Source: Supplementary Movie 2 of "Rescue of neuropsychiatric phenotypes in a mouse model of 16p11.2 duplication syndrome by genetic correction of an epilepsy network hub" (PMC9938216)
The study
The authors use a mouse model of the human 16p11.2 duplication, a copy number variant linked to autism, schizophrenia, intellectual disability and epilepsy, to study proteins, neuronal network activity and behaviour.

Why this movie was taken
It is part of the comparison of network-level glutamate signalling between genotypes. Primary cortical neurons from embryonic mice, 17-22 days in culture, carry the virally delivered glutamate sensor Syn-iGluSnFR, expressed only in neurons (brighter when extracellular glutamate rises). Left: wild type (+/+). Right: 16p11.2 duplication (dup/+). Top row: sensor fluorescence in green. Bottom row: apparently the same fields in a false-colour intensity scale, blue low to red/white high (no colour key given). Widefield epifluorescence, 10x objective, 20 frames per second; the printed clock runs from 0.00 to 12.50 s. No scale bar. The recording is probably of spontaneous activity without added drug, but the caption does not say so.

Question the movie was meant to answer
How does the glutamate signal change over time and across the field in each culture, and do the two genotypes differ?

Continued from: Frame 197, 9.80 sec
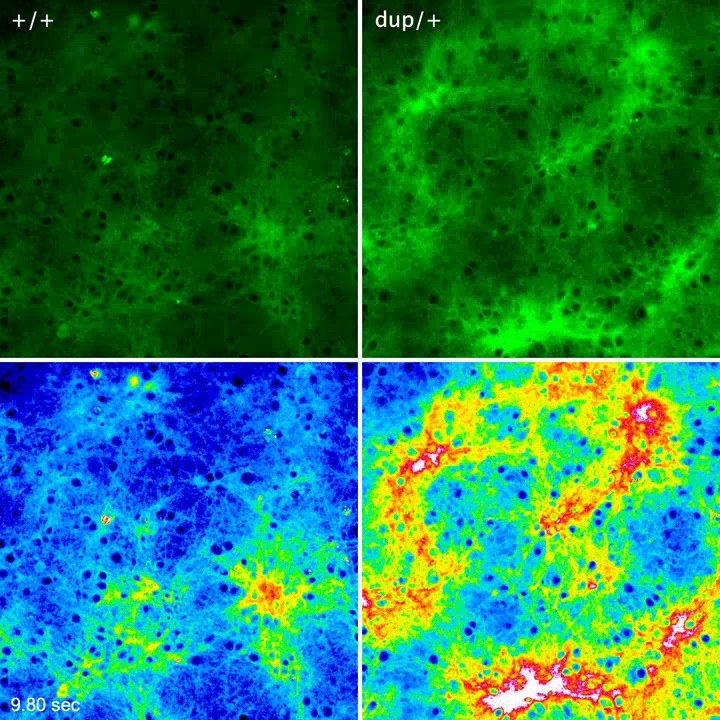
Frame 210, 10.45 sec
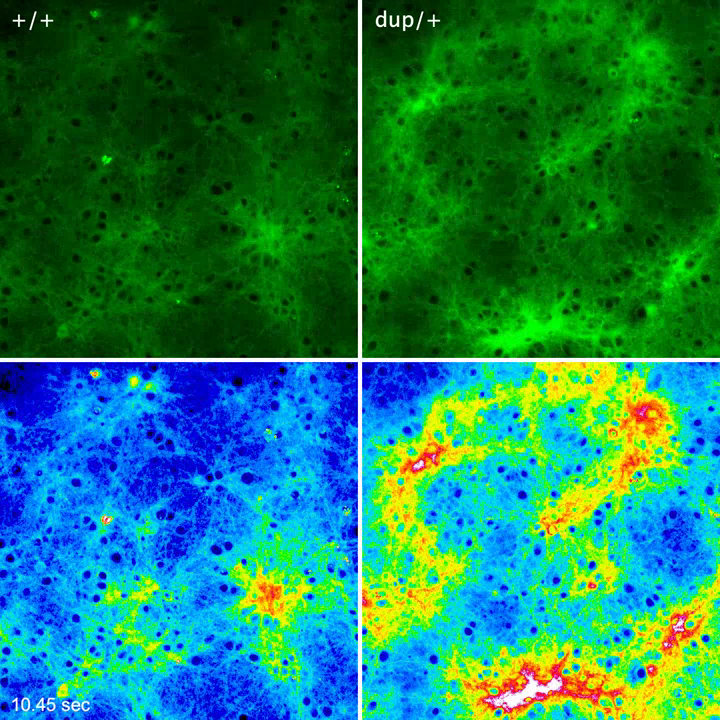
Both networks pass the peak of a burst, and wild type clears its glutamate faster. In wild type, sensor signal climbs in two steps, slowing near 9.90, to a peak around 10.00 to 10.05 at about 37% above rest, in the star-shaped patch, lower mat and upper-left neurites together, with no resolved front. This is several times larger than its earlier faint events, so healthy recurrent excitation can recruit this network strongly too. Half of the rise is gone by about 10.35, and roughly a third remains at 10.45.

The dup/+ burst stays near its maximum from about 9.85 to 10.10, at roughly 75% above rest, then declines everywhere as clearance overtakes release. About two thirds of its rise remains at 10.45, a second after onset. Its peak is about five times that of its own first burst, and the densest patches saturate the display, so even this is an underestimate.

The broad dup/+ crest implies continued firing. Weaker inhibition, larger vesicle pools or prolonged NMDA currents could sustain it, but none is tested here. The larger absolute rise partly reflects brighter sensor. The overlap in timing is probably coincidence, since the cultures are separate.

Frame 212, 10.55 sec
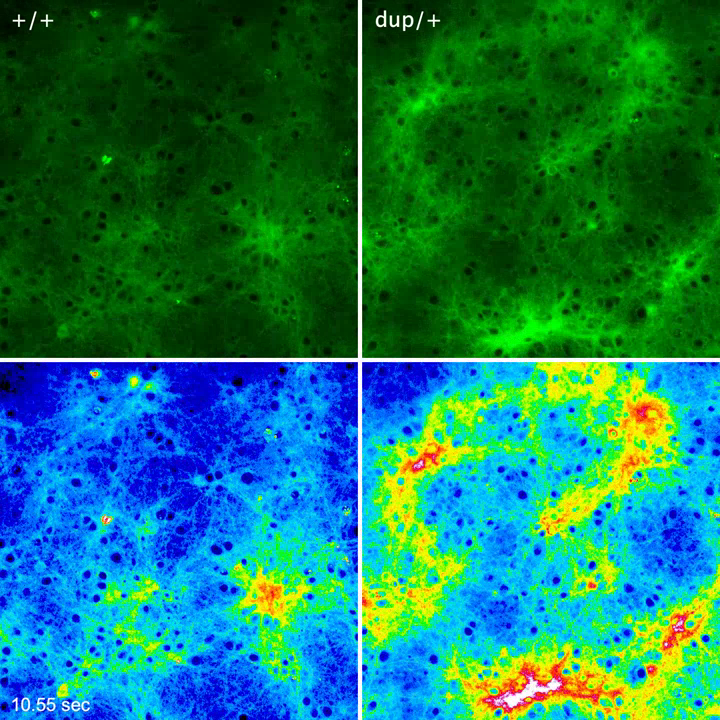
Both networks are still clearing glutamate from their bursts. In dup/+, sensor signal falls in each frame along the upper-left arc, left edge, upper-right mass and right-hand band, yet about half of the rise is still present at 10.55, more than half a second after the crest. Wild type keeps falling too, with about a quarter of its rise left.

The dup/+ decline is slow for a system whose transporters normally clear single release events in far less than 100 milliseconds, so the tail probably reflects continuing but weakening release, perhaps driven by residual calcium in the terminals or by neurons still firing. Slower uptake could produce the same tail. So could the sensor itself, which competes with transporters for glutamate and delays its uptake when densely expressed (PMC7255799); dup/+ has the brighter sensor.

Measured from the peak, the wild-type signal halves in about 0.3 seconds and the dup/+ signal in almost 0.6. However, the first dup/+ burst also halved in about 0.25 seconds, so slow clearance is not fixed in this culture and appears with its larger burst.

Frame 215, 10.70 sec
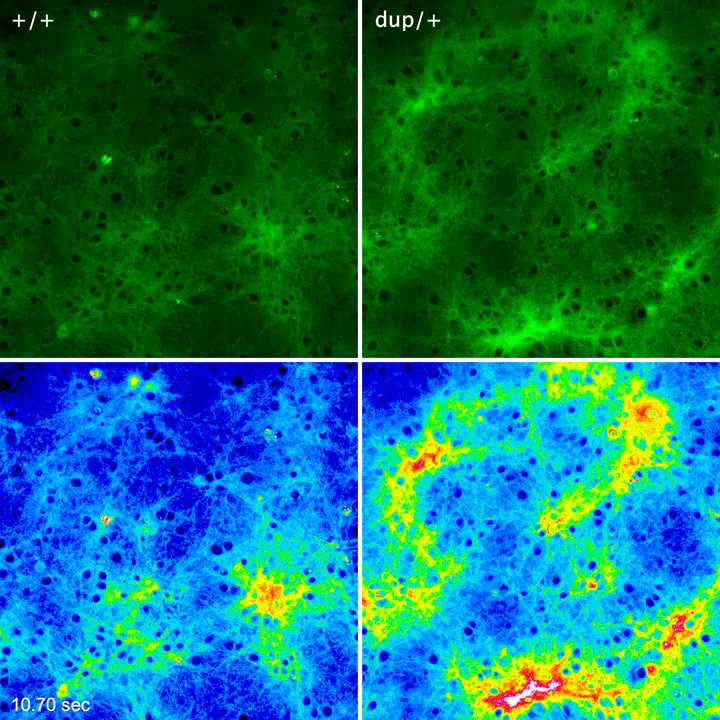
Both networks are winding down, dup/+ from a much higher level. Sensor signal falls further across the dup/+ upper-left arc, upper-right mass, right-hand band and the rim of the lower patch, and the mat between them dims too, but nearly 40% of the rise remains at 10.70. This burst has now lasted about 1.2 seconds from onset, already longer than the whole first one, and at this point still exceeds the first burst's peak.

The regions fade together, so no one area seems to sustain the tail. Scattered late release throughout the network, or slower clearance everywhere, fits better than one group of neurons that keeps firing. Glutamate held by dense sensor may add to it.

The wild-type network is also still fading, with about a fifth of its rise left and no after-discharge. The two declines differ in speed as well as size, which suggests more prolonged release or slower clearance in dup/+, but rests on single bursts in separate cultures.

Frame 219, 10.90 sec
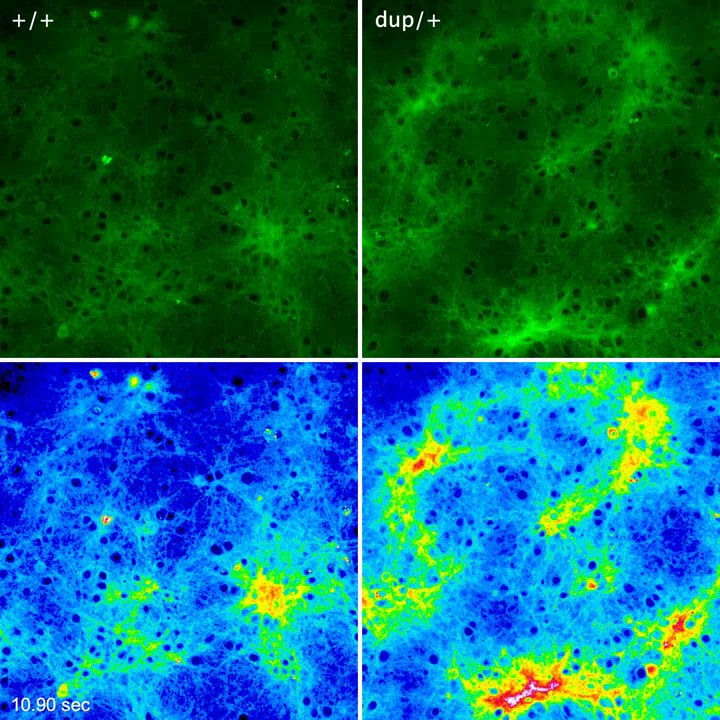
The dup/+ network is still well above rest, though its decline is slowing. Sensor signal falls further in the upper-right mass, top edge, upper-left arc and lower patch, mostly by 10.80, then only a little up to 10.90, when about a quarter of the burst's rise remains. That remainder is larger than the whole first burst at its peak. The flattening suggests that fast clearance of the main discharge is over and a slower component is exposed: scattered late release, slowed uptake or glutamate held by dense sensor. The visible tail now extends about 1.4 seconds from onset.

No region has rebrightened, so the remaining release is not yet enough to restart recurrent firing; depleted vesicle pools and slow potassium currents probably help prevent this.

The wild-type network is close to rest, with about a tenth of its rise left and no after-discharge. Its burst was both smaller and cleared sooner than this dup/+ one, but the first dup/+ burst also ended fast, so burst length varies within one culture.

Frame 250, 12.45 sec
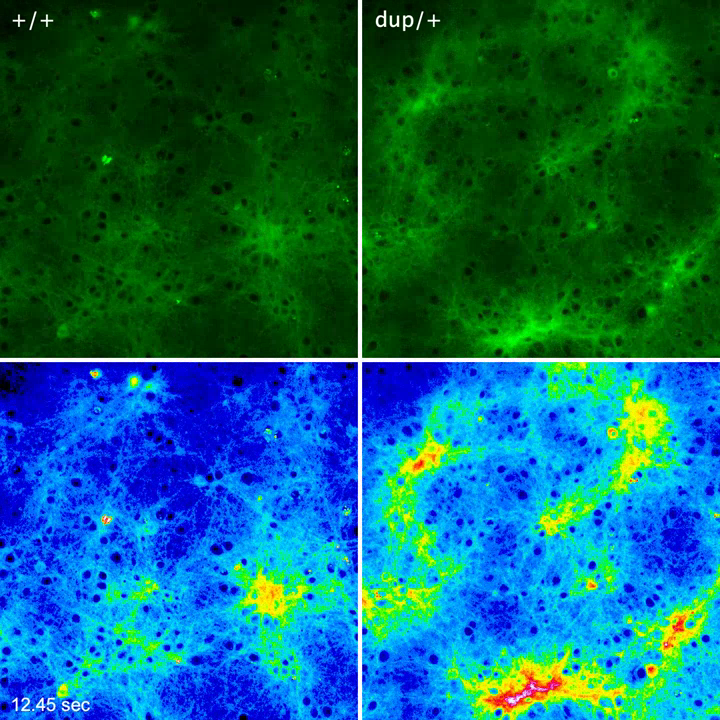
The dup/+ network does not return to rest: its glutamate stays raised and rebounds. Sensor signal reaches a low near 11.10 seconds with about 20% of the burst's rise left, then climbs within about 0.2 seconds to nearly 30%, in the upper-left arc, lower patch, top edge and right-hand neurites together. It sags, hovers, and lifts again weakly between 11.90 and 12.10, before slipping to about 20% at 12.45. These are probably small after-bursts on a raised background.

In other cortical cultures, synchronous discharges often come in series about a second or less apart, attributed to synaptic facilitation that outlasts vesicle depression (PMC3795681). That would fit these rebounds, though nothing here tests it. The steady part of the tail could be asynchronous release, slowed uptake or sensor buffering.

Wild type decays smoothly to within a few percent of its burst from rest, without rebounds. Over 12.45 seconds it fired three events, two of them faint, and dup/+ two bursts plus after-bursts. Dup/+ therefore differs in size and persistence rather than in event number. Sensor expression, cell density and chance could give the same contrast.

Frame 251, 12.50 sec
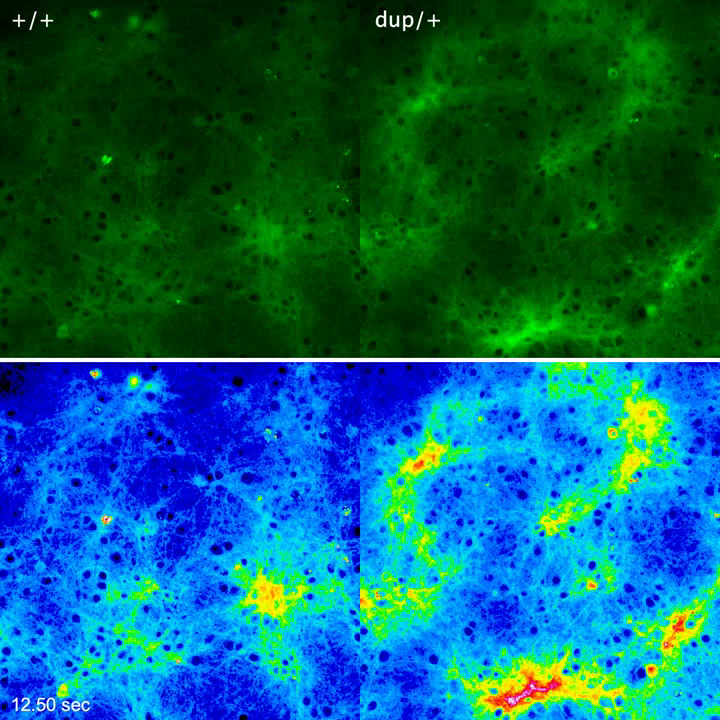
The recording ends with wild type at rest but dup/+ still above it: glutamate signal in the dense dup/+ patches, the left edge, the upper-right mass and the top edge remains about 15% higher than at the start, while wild type is within a few percent. The slight dimming and softening of fine neurites in this frame affects both cultures at once, so it is a compression effect rather than a loss of processes or of glutamate. Because this frame is drawn afresh, the raised dup/+ level is not just left over from earlier frames.

Dup/+ has now stayed raised for about 3 seconds since its second burst began. Its first burst had cleared within about a second, so the slow recovery belongs to this larger burst and its after-bursts. Continuing release, slowed uptake or glutamate held on dense sensor could each keep the level up.

The wild-type events came about 4 seconds apart and ended about 2.5 seconds after the last peak, so another would not yet be expected. Neither network's next event is in view.

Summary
Excitatory neurons in each culture release glutamate onto a shared neurite mat, where the surface sensor reports the balance between release and uptake. Recurrent excitation probably turns scattered firing into network-wide events, and astrocytes probably do most of the clearing. Wild type fires three events: two faint ones peaking near 1.90 s and 5.75 s (about 5% and 2% above rest) and a strong burst that starts slowly around 9.6 to 9.7 s and peaks near 10.0 s at about 37%. Dup/+ fires two: one from about 3.85 s, peaking at 4.10 s at about 15%, and a much larger one from about 9.45 s that stays near its maximum from 9.85 to 10.10 s, at roughly 75%.

The wild-type burst halves in about 0.3 s and is nearly gone by 11.5 s. The first dup/+ burst halves in about 0.25 s and has cleared by 5.5 s. The second needs almost 0.6 s to halve, then stops falling: signal rebounds near 11.1 to 11.3 s, lifts weakly again near 12.0 s, and is still about 15% above its starting level at 12.50 s.

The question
Partly answered. Glutamate signal rises across each field together, with no front resolved at 20 frames per second, and most strongly in neurite-dense regions. In these two cultures dup/+ does not fire more separate events than wild type; it differs in having the larger and longer burst, followed by after-bursts. Frames at 0.00, 1.90, 4.10, 5.75, 10.00, 10.45, 11.30 and 12.50 s show this best, and the false-colour fields show the small events more clearly. Whether genotype causes the difference is not answered: there is one field each over 12.5 s, dup/+ starts with brighter sensor, its densest patches saturate the display, and percentages of displayed brightness include unknown background. Baseline-normalised traces from many independent cultures are needed.

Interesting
First, dup/+ signal stays raised for about 3 s after its second onset and rebounds at least once, perhaps twice. In other cortical cultures synchronous discharges often come in series about a second or less apart, attributed to facilitation outlasting synaptic depression (PMC3795681). Asynchronous release, slowed uptake or buffering could supply the steady part; dense sensor is known to delay uptake (PMC7255799). I am fairly sure of the raised level and the first rebound, less sure of the second, and unsure of the cause. Tetrodotoxin during the tail, partial transporter block and lower sensor expression would help separate these.

Second, event size varies several-fold within each culture, about fivefold between the two dup/+ bursts and more in wild type, and the slow tail appears only after the largest burst. A difference between genotypes could therefore partly be a difference in how often large bursts occur. Comparing decay between bursts of matched size in long recordings, with AP5 or a GABA-A blocker, would test this.

Third, both large bursts climb in steps, most clearly in dup/+, where signal levels at 9.70 s and then rises faster than before. Two volleys of firing or wider recruitment could explain it; faster imaging with electrode recording would tell. The same neurite-rich arcs lead every event, through denser synapses or simply more sensor.

